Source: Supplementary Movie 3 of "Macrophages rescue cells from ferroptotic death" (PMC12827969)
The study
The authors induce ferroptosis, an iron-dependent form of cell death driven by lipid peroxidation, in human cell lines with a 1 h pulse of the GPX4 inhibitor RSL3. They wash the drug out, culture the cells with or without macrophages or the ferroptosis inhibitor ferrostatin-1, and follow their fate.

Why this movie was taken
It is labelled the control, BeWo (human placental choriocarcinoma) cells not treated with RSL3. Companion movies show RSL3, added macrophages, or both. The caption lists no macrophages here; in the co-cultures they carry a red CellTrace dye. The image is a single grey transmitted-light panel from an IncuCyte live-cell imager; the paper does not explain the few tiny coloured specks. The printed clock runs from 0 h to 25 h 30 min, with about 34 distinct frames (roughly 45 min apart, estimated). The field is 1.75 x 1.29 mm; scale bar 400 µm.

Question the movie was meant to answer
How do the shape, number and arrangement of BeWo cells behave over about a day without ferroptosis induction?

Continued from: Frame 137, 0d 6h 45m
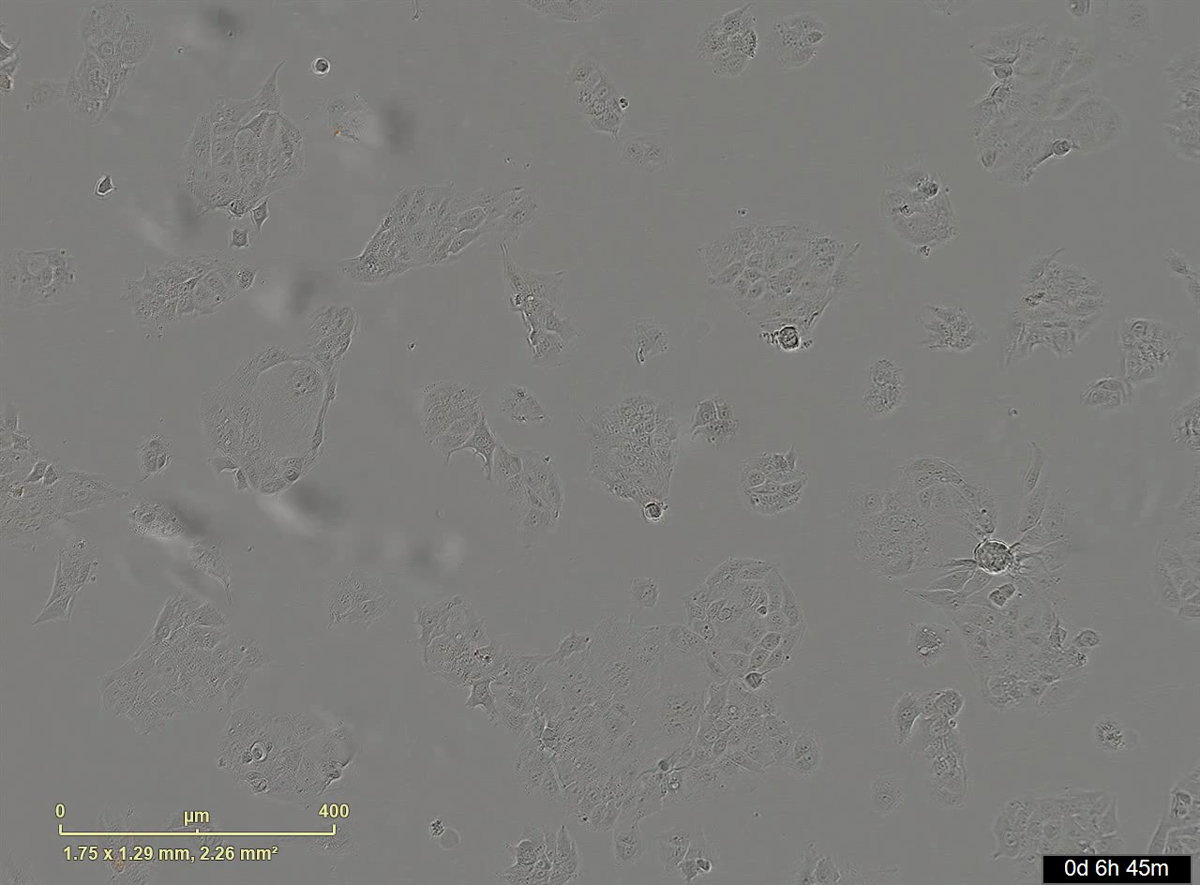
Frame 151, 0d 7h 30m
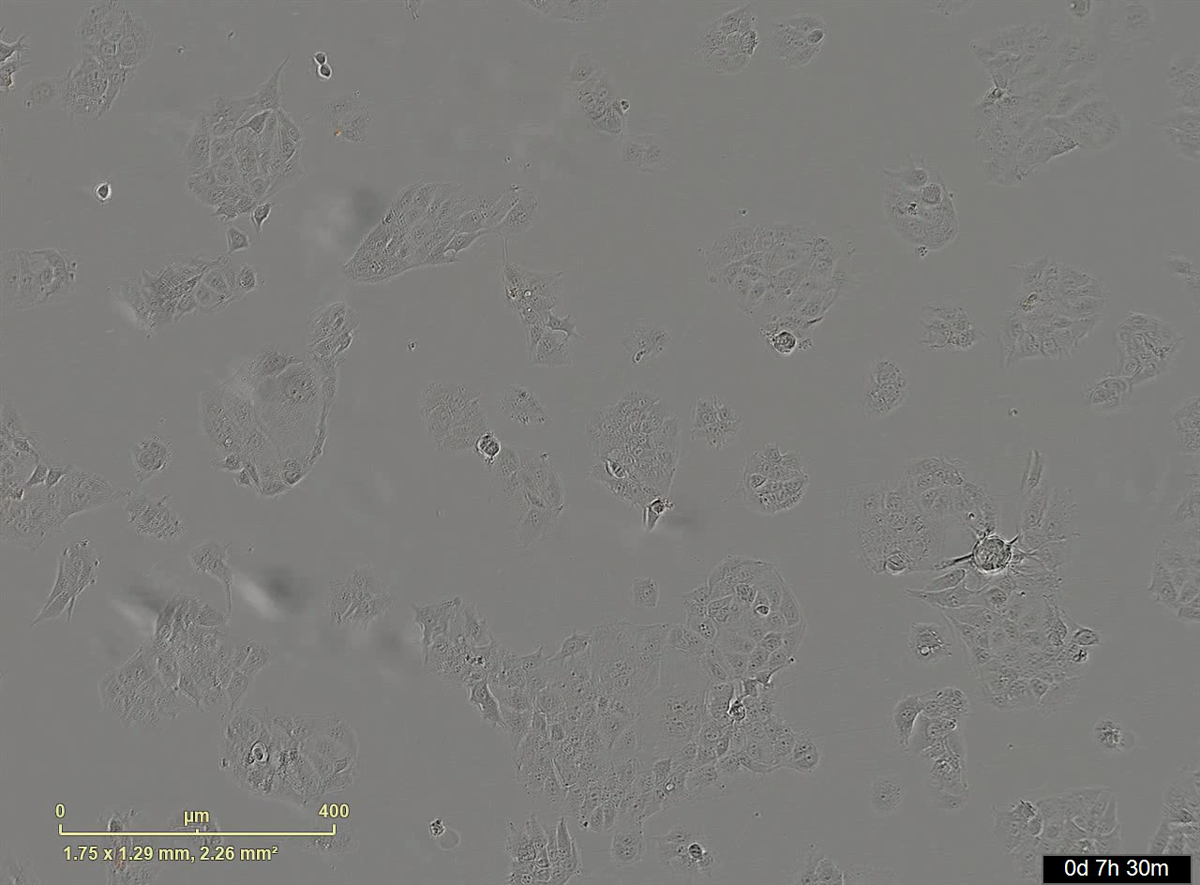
The BeWo culture keeps dividing, and one case is now quite clear: the solitary upper-left cell that had rounded by 6 h 45 min is a tight, two-lobed doublet, as expected from cytokinesis just before the daughters respread. The balled cell at the central island's lower tip has become two angular, adjoining bodies, probably daughters rebuilding adhesions, though I did not see the split. Compact cells in the upper-right island have also flattened.

New rounding continues. The spiky cell bridging two small islands left of centre has withdrawn its processes into a refractile ball, loosening that link; mitosis is likely but unproven.

The giant cell remains tethered and undivided at roughly 60 µm across, now round for at least 90 min, so prolonged or abnormal mitosis stays plausible. The two-lobed body below it has flattened into the sheet. The ring-like island's two small cells stay attached, and the suspected dying body near the bottom edge keeps its pale blister, without wider loss.

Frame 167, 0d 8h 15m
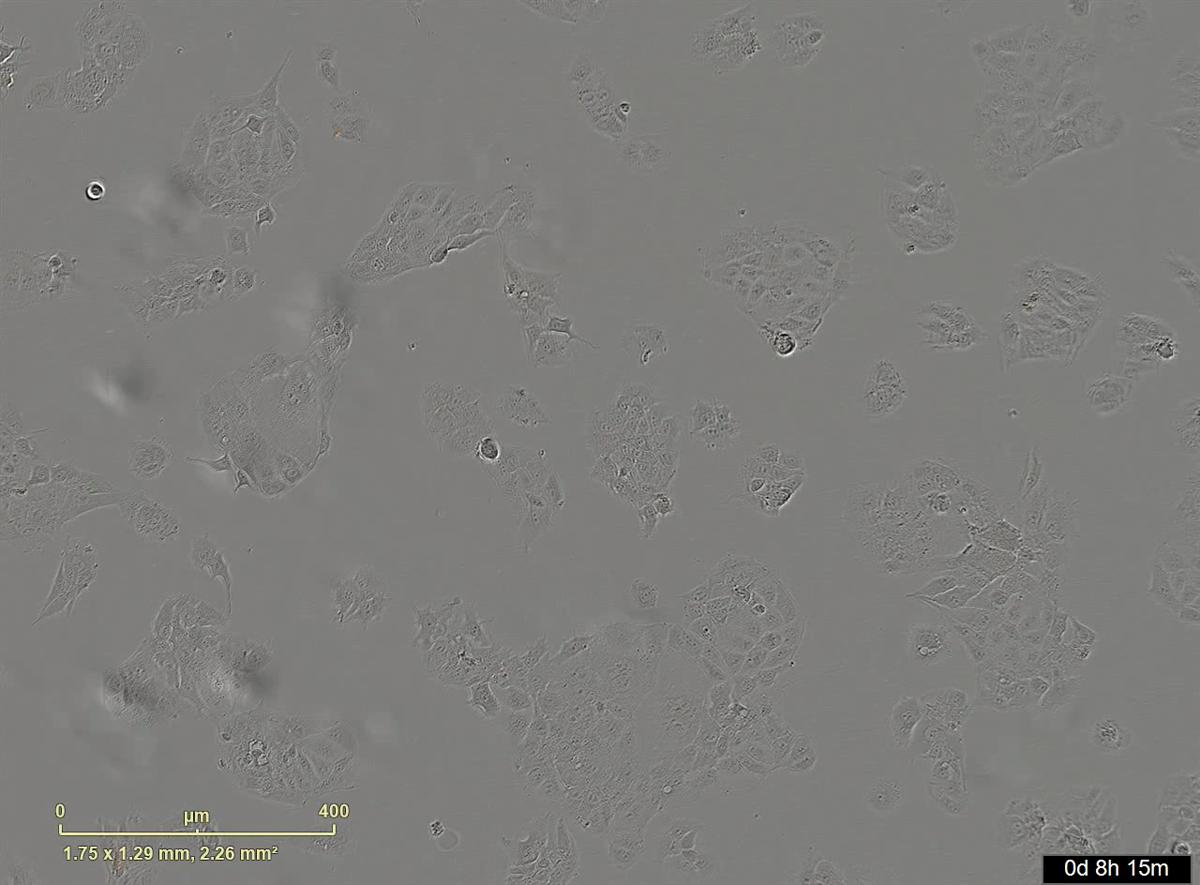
The giant cell in the large right-hand island has ended its rounding by respreading: the refractile sphere and its radial tethers are gone, and two flat, granular sheets now lie side by side across that waist, with one sharp border between them and no obvious debris. Death is now unlikely. A prolonged mitosis fits best, leaving either two large daughters or one cell whose cleavage is incomplete.

Ordinary division completes as well. The upper-left doublet has become two flatter, adjoining daughters, so adhesions were rebuilt within about 45 min. The two small cells on the ring-like island's lower edge have sprouted pointed processes, one reaching well onto bare substrate, so the presumed daughters are probing outward or starting to migrate.

The ball between the two small left-central islands stays round. A solitary upper-left cell is now a smooth sphere, slightly displaced, so mitosis or loosening are both possible. A compact cell has appeared in a small right-hand group. The suspected dying body keeps its blister, still without wider loss.

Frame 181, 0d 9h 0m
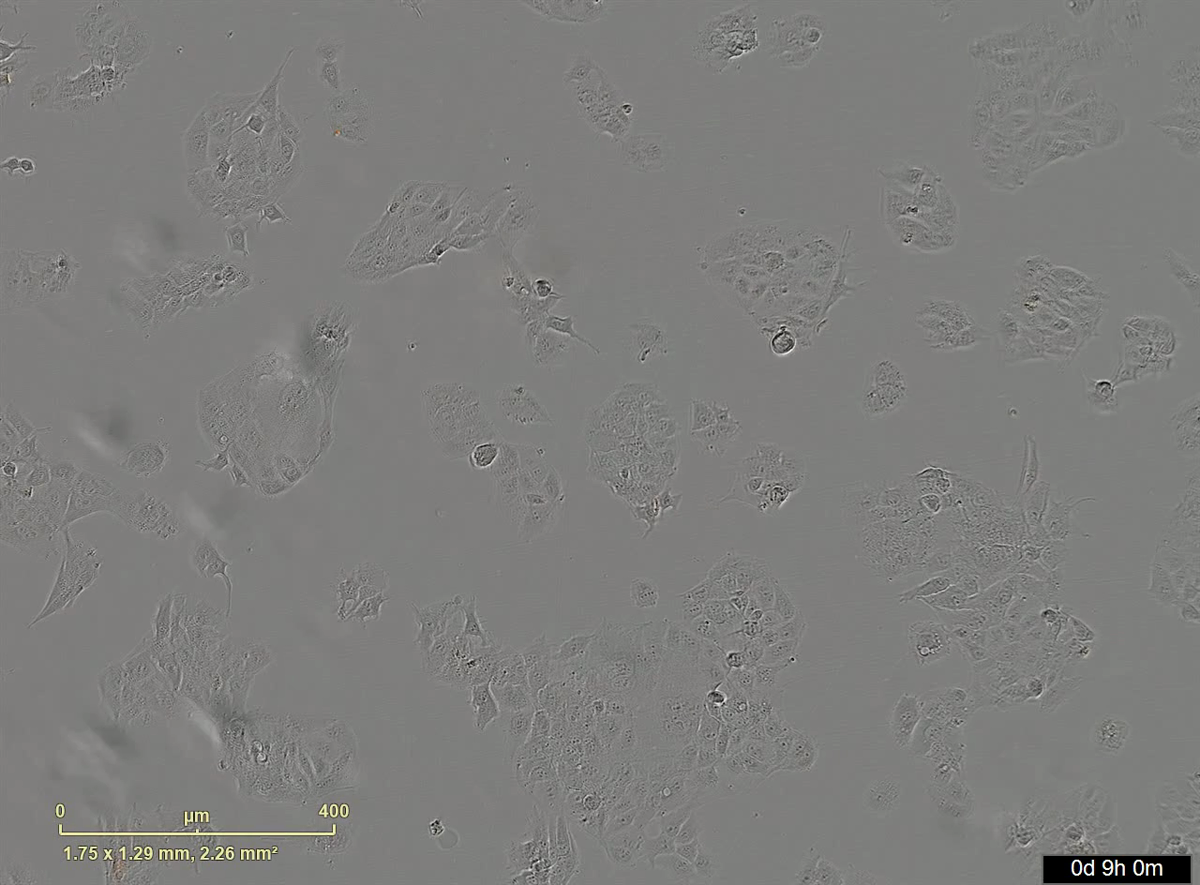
The BeWo cells continue to cycle asynchronously, with some rounded cells respreading as others contract. In the large right-hand island, the border between the giant cell's two flat halves has faded to a short remnant, which hints that cleavage is being undone. In the small right-hand group, the compact cell has given way to flat cells with clear borders, while a cell in the group just below has now balled up. New compact cells also appear in the large lower island and the elongated central cluster, probably entering mitosis. The ball between the two left-central islands has stayed round since 7 h 30 min without visibly dividing, so slow mitosis, arrest or early death all remain possible.

The smooth upper-left sphere has gone, and a small doublet now lies about 120 µm away at the left edge. The sphere may have loosened, drifted and divided, but I cannot confirm that they are the same cell.

On the ring-like island, the presumed daughters have shortened their processes and drawn in against the margin, so they were probing rather than migrating away. Cells at its upper tip have contracted into a dark, spiky cluster that is still attached. Loss remains sporadic.

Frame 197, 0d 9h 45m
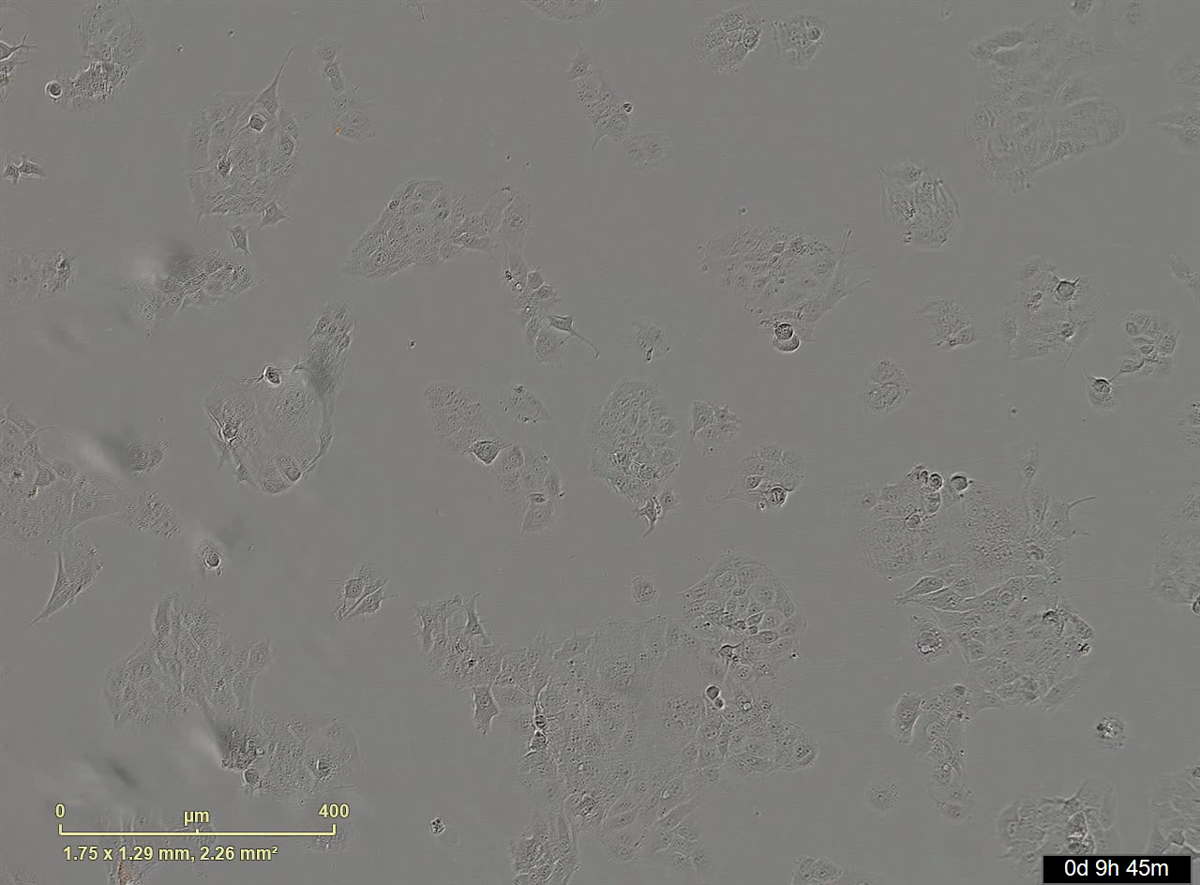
BeWo division now passes through a visible split: the cell at the lower tip of the upper-right-central island, round since 6 h 45 min, has become a tight doublet, as expected when an actomyosin ring separates daughters during cytokinesis. Its rounding lasted over two hours, a slow mitosis for this culture. The left-edge doublet has become two angular, attached cells, supporting division there. The ball between the two left-central islands has flattened into a polygon after about two hours round, so early death is now unlikely; slow mitosis fits, but I see no clear daughter pair.

The giant cell's internal border has gone, leaving one continuous granular sheet. Its cleavage therefore probably regressed, although a border between two daughters that has simply become too thin to see would look similar.

In the ring-like island, the dark, spiky upper cluster has largely respread, so its contraction was reversible. Along the upper-left margin, cells have pulled in, and one has balled up while fibres still tether it, indenting the rim without breaking the island apart.

New rounding includes the solitary lower-left cell, which has withdrawn its long process, and several cells atop the large right-hand island; mitosis is probable, not proven. The dead-looking body near the bottom edge keeps its pale blister, without wider loss.

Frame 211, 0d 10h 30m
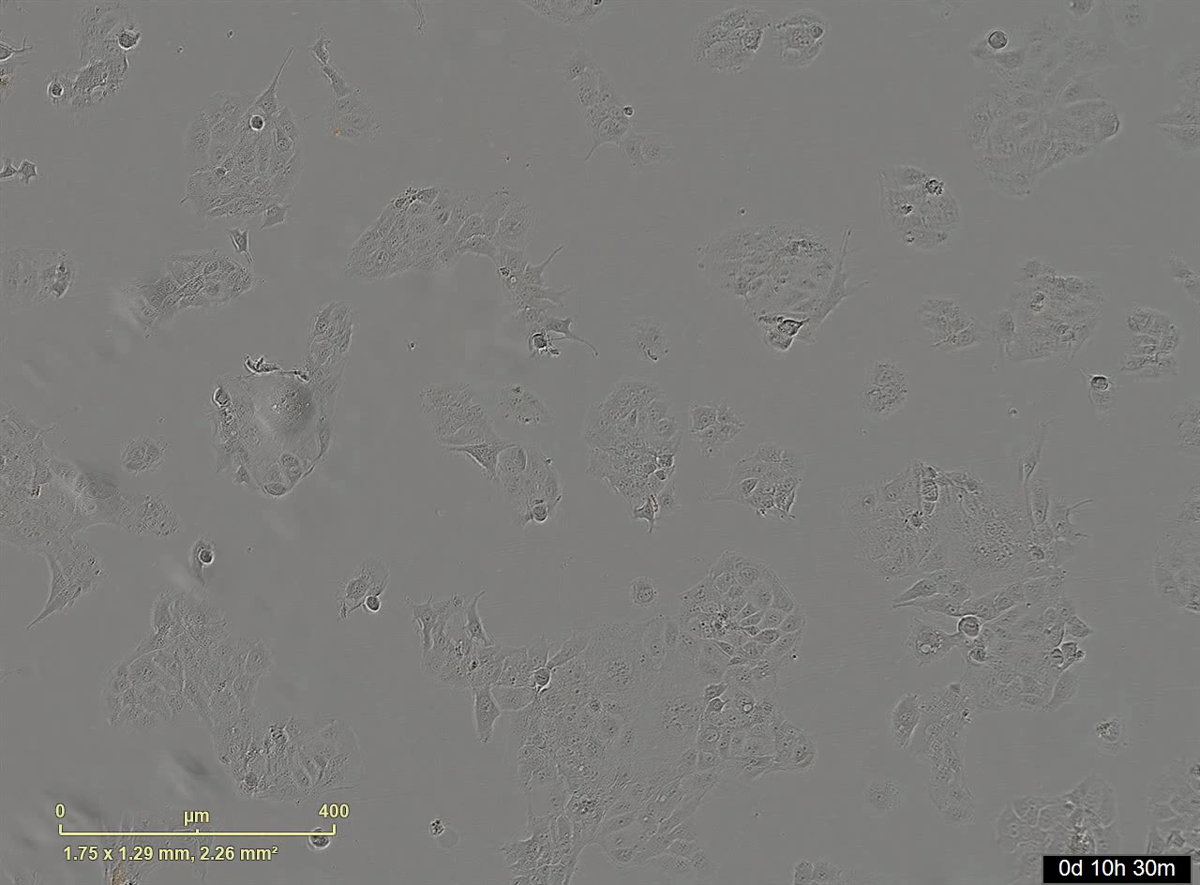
The broad cell inside the ring-like island has begun to accumulate bright vesicles around its large, nucleolated nucleus, while its edges stay flat against the rim. Storage droplets or swollen endolysosomes could look like this. The mound-like shading over the cell is probably not doming: a similar blurred patch lay over the island's upper tip at 9 h and 9 h 45 min and has drifted inward, as out-of-focus material would. The tethered ball on the upper margin has stretched into a dark band along the rim, so it has partly respread, perhaps after division.

Elsewhere, division is completing. The doublet at the upper-right-central island's tip has flattened into adjoining daughters, one still angular and dense, and the polygon between the left-central islands has spread into a pointed, adherent cell, further evidence that it is viable. Several cells atop the large right-hand island have also flattened, and the giant cell there shows dark, nucleolus-like spots in two patches within one sheet, as a cell with two large nuclei would.

New balls at that island's waist, in the small lower-left trio and in the upper-right island probably mark mitotic entry. The remnant near the bottom edge persists, without wider loss.

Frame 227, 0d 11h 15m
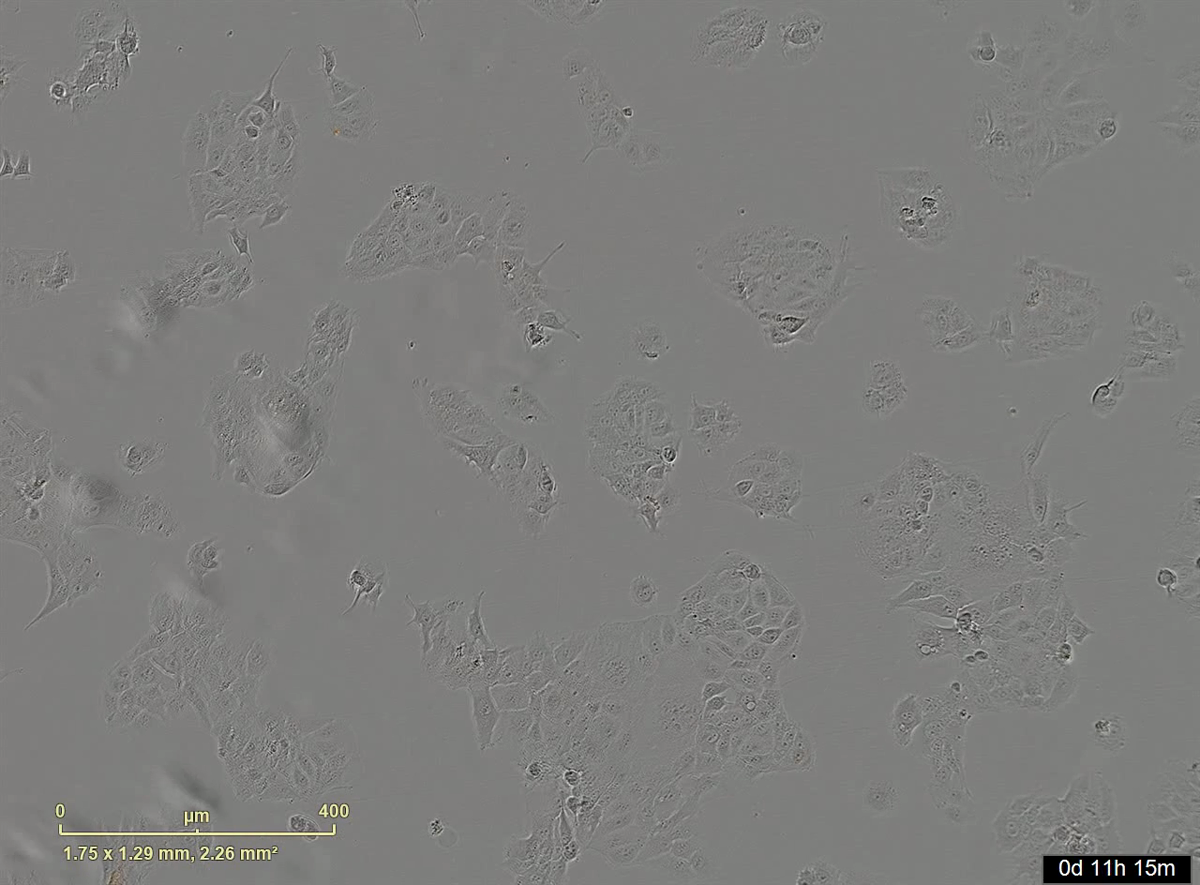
The ring-like island has relaxed its rim while vesicles multiply around the central cell's nucleus. The dark band along the upper margin has given way to a compact cluster and spread cells, and the left-flank ball has merged into flat cells, so those contractions were reversible. The central cell has neither rounded into a refractile sphere nor divided. The blurred shading over it has slid toward the lower rim, and a similar patch lies over the island to its left; both are probably material above the focal plane rather than lifted cells.

Division continues elsewhere. The solitary lower-left ball is now a two-lobed, partly spread body, and the balls in the upper-right island and the spindle-tipped upper-left island have become doublets, fitting cytokinesis. The lower-left trio's ball has gone, leaving angular, attached cells. Compact cells newly contract in the large lower island. Dark, irregular bodies in a small upper-right island could be dividing or dying, but there is no wider loss.

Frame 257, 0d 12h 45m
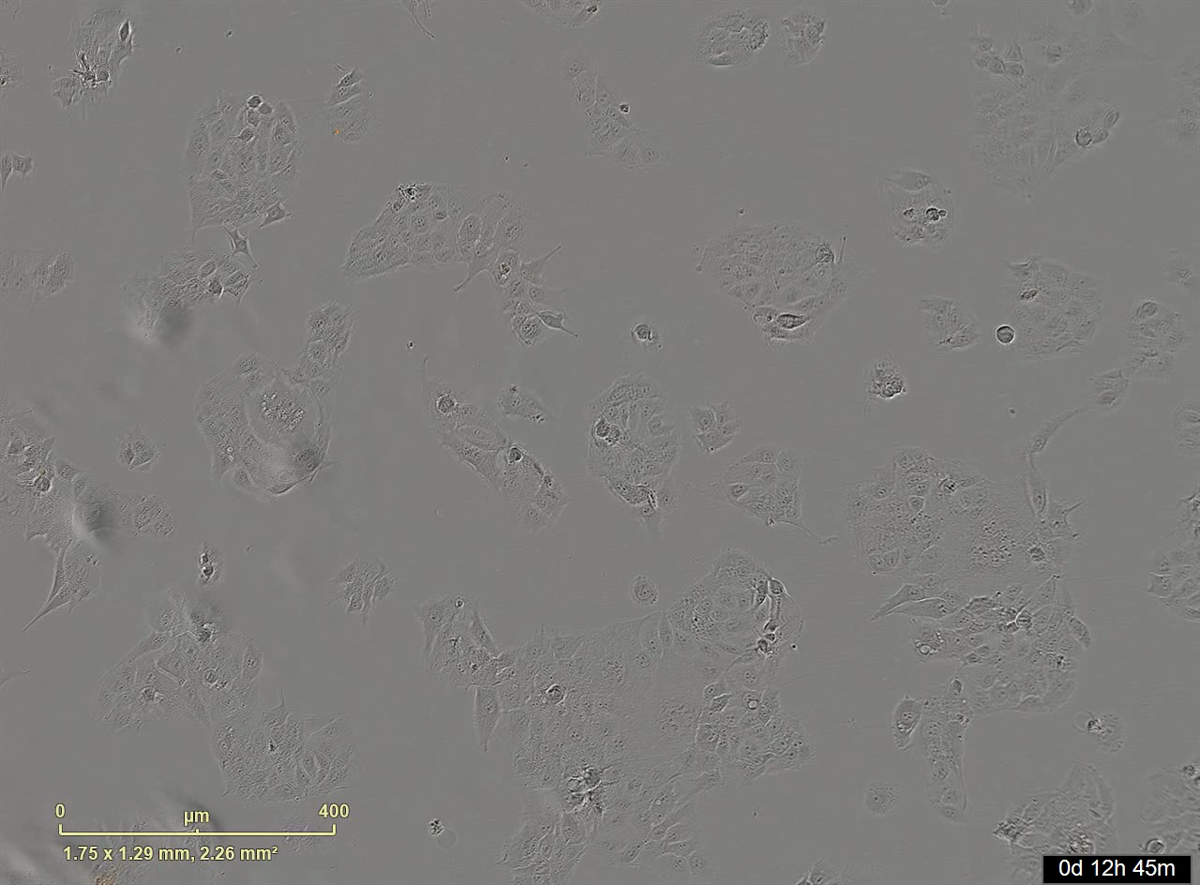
The broad cell inside the ring-like island now lies flat and sharply bordered, with coarse vesicles massed around its nucleus. It has neither balled up nor divided, so mitosis is unlikely and a growing vesicle store fits better; what fills the vesicles is unknown. The out-of-focus shading has drifted on to the lower rim.

Division and recontraction go on elsewhere. The solitary lower-left cell, two-lobed at 11 h 15 min, spread into a flat group by 12 h but has now pulled into compact bodies, so either new division or blebbing death would fit. The upper-right island's doublet has resolved into small adjoining cells. An angular cell between two right-hand groups has become a smooth sphere, probably entering mitosis, as has a solitary cell near the centre. The tight cell below the small right-hand group has flattened and met a long process from the large right-hand island, linking the two.

One small right-central group has contracted into a knobbly cluster, with the same two possibilities. Dark bodies persist in the small upper-right island, without wider loss.

